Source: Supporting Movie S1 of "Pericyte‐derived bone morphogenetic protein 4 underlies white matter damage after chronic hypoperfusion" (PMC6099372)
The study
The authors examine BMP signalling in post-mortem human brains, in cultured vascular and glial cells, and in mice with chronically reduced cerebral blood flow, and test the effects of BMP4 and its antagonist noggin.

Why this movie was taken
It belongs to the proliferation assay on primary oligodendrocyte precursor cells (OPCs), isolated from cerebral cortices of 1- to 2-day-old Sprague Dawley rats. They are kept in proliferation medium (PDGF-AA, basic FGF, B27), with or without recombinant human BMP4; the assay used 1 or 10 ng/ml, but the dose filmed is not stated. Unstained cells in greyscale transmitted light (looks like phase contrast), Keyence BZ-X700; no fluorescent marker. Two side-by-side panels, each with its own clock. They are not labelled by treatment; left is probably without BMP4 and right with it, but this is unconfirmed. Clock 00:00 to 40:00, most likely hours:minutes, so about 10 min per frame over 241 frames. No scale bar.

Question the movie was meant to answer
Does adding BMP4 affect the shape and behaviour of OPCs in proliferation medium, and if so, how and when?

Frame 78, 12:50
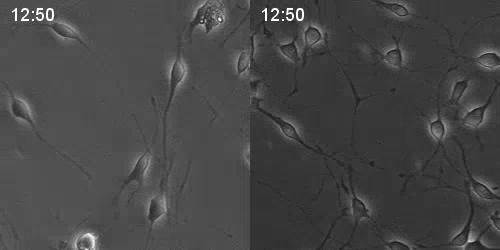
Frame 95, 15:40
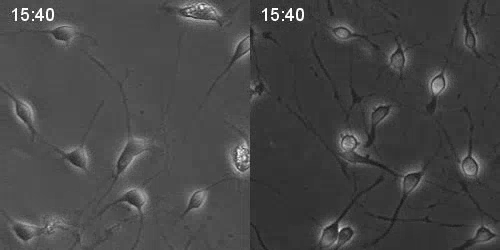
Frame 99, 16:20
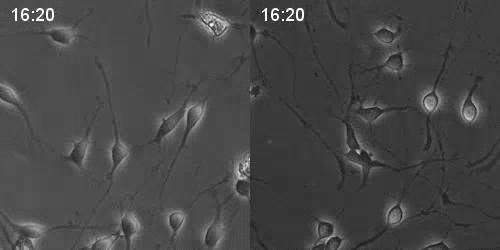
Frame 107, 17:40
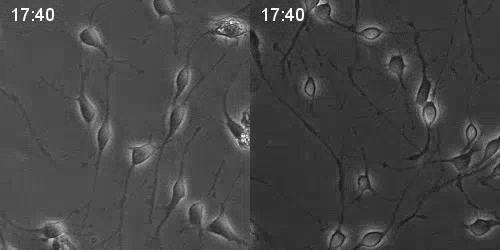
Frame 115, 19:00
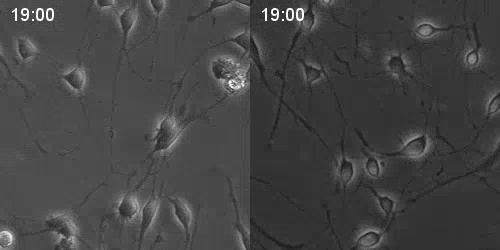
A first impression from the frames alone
One OPC may have parked by about 10 h and stayed undivided for up to 30 h, well before its neighbours changed. Seen: a soma occupies nearly the same position in every sampled frame from 10:10 to 40:00. It is multipolar and compact at first, clearly polygonal by about 17:00 to 19:00, fringed with short spikes by 22:20, and broad and dark by 32:00. No division is seen there, although neighbours divide until about 31:20. The notes date stationary multipolar cells to 20:20 or later. Inference: individual cells may cross into a stable adhesive state many hours apart under the same medium, which suggests pre-existing heterogeneity (cell-cycle phase, receptor level or identity) rather than a uniform response. Identity is less secure around 13:20 to 13:50, when cells crowd, and it could be a cell that was different from the start.

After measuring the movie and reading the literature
One BMP4-treated glial precursor stopped moving hours early
In the BMP4-treated dish, 1 of 13 precursor cells that could be tracked stopped crawling at about 8.5 hours, roughly 10 hours before the next, and was not seen to divide, but it broadened and darkened only at about 18 hours and already looked unusual when filming began.

First, what could not be shown: cell identity, cycle phase, receptor level and BMP4 causation cannot be tested in unstained films of one field per condition. A test of whether stopping generally precedes spreading under BMP4 came out against a general or specific rule.

The observation itself holds. One soma in the BMP4 panel takes up its place at about 8.5 h, not 10 h, and stays to 40 h. Consecutive frames show no replacement, including at 13:20-13:50, and no mitotic rounding. It is 1 of 13 tracked survivors in that panel; the other 12 settled between 21 and 39 h (17.8 h with a looser criterion), and 0 of 19 control survivors before 26.7 h. Forward tracking, free of survivor bias, agrees: of objects followed from 10, 15 and 20 h, only this cell stayed put for 6 h or more in the BMP4 panel, and none did in the control.

Two corrections matter. The cell did not change shape when it stopped: half of its widening and darkening came 9-10 h later, near 18 h. And it was not plainly a typical bipolar precursor that switched early. Traced back, it is already small, dark and three-pronged at frame 1, alternates between bipolar migration and compact pauses, and probably never divides in the film, with one uncertain link at frames 6-9. That fits the reader's pre-existing difference, but equally a different cell type.

The lag is not a rule. Among cells that both widened and darkened, a darkening lag of 4 h or more appears in 2 of 9 BMP4 cells and 2 of 5 controls in S1, and in 7 of 12 S2 right-panel cells; late stoppers leave little film to measure. Movie S2 has one similar early-parked cell, but its shape changed with the stop, and 7 of 30 S2 control cells also settle by 16 h, so stopping alone is not a BMP4 signature.

The paper reports the population conversion, without single-cell timing in the passages read. Figure 5A confirms left as control and right as BMP4 at 40 h, but its two 20 h stills appear exchanged: the one labelled Cont matches the movie's BMP4 panel and contains this very cell. Figure S3 could not be displayed.

Wide single-cell spread in cycle and differentiation time is established for rat O-2A/OPCs. I judge this a real, modest, single-cell case of asynchrony. Many tracked cells, a known addition time, a SMAD or Id1 reporter and end-point OLIG2, GFAP and p21 would decide it.

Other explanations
1) A different cell type from the start (astrocyte progenitor, committed or post-mitotic cell): about 22%. For: dark and three-pronged at frame 1, no division in 40 h. Against: migrates as a thin bipolar cell at frames 18-28 and 45-50; ends looking like neighbours. Needs markers; cannot be run.
2) BMP4 acts in two separable steps, arrest first and spreading hours later: about 8%. For: 9-10 h lag in this cell. Against: among cells that both widened and darkened, a darkening lag of 4 h or more occurs in only 2 of 9 in S1 BMP4 (this cell and one borderline, whose darkening lag is 3.8-4.0 h), 7 of 12 in S2 right, but also 2 of 5 in S1 control; late stoppers have little film left to show a lag; the S2 counterpart lagged about 2 h.
3) Chance arrest on a sticky patch or by contact: about 5%. Other cells pass close without stopping.
4) Identity swap: under 3% after frame 52; about 10% for the trace before frame 10.

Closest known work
Nearest opened: PMC1481529 (passages), time-lapse of rat O-2A/OPC clones. Same: wide single-cell spread in cycle and differentiation times under one medium. Differs: oligodendrocyte fate, no BMP4, no motility stop. Left as new: one BMP4-panel cell's early stop and its timing.
PMC5658394 (opened, passages): Sox10-Venus OPCs can become flat type II astrocytes with short processes; time-lapse shown for oligodendrocyte differentiation; no single-cell timing of the astrocyte change in the passages read.
PMC4884839 (opened, passages): review of BMP4 inhibiting the oligodendrocyte lineage; no single-cell timing in the passages read.
PMC6372724 (abstract only): OPCs become functionally heterogeneous with age. PMC6104045 (abstract only): asymmetric OPC division; no division seen here.
Seven searches gave no live-imaging study of BMP-treated OPC timing; the collection is openly licensed papers only.

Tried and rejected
Cell replacement at 13:20-13:50: rejected. Missed mitosis after parking: no rounding above 1.70x background; not excluded at frames 6-9. Survivor bias as the source of the outlier: forward tracking gives the same single early cell. Long-parked control cells: one inspected early hit was a clock lock, two were on blank field; first S1 control settling 26.7 h. Stage drift: the smudge template locked unreliably (0.50-0.88) and was dropped; by eye the smudge stays put. Arrest-before-spreading as a general BMP4 sequence: tested and not supported. BMP4-specificity of stopping: against in S2 controls (7 of 30 settled by 16 h). The S2 control tracks include at least one cell joined to debris.

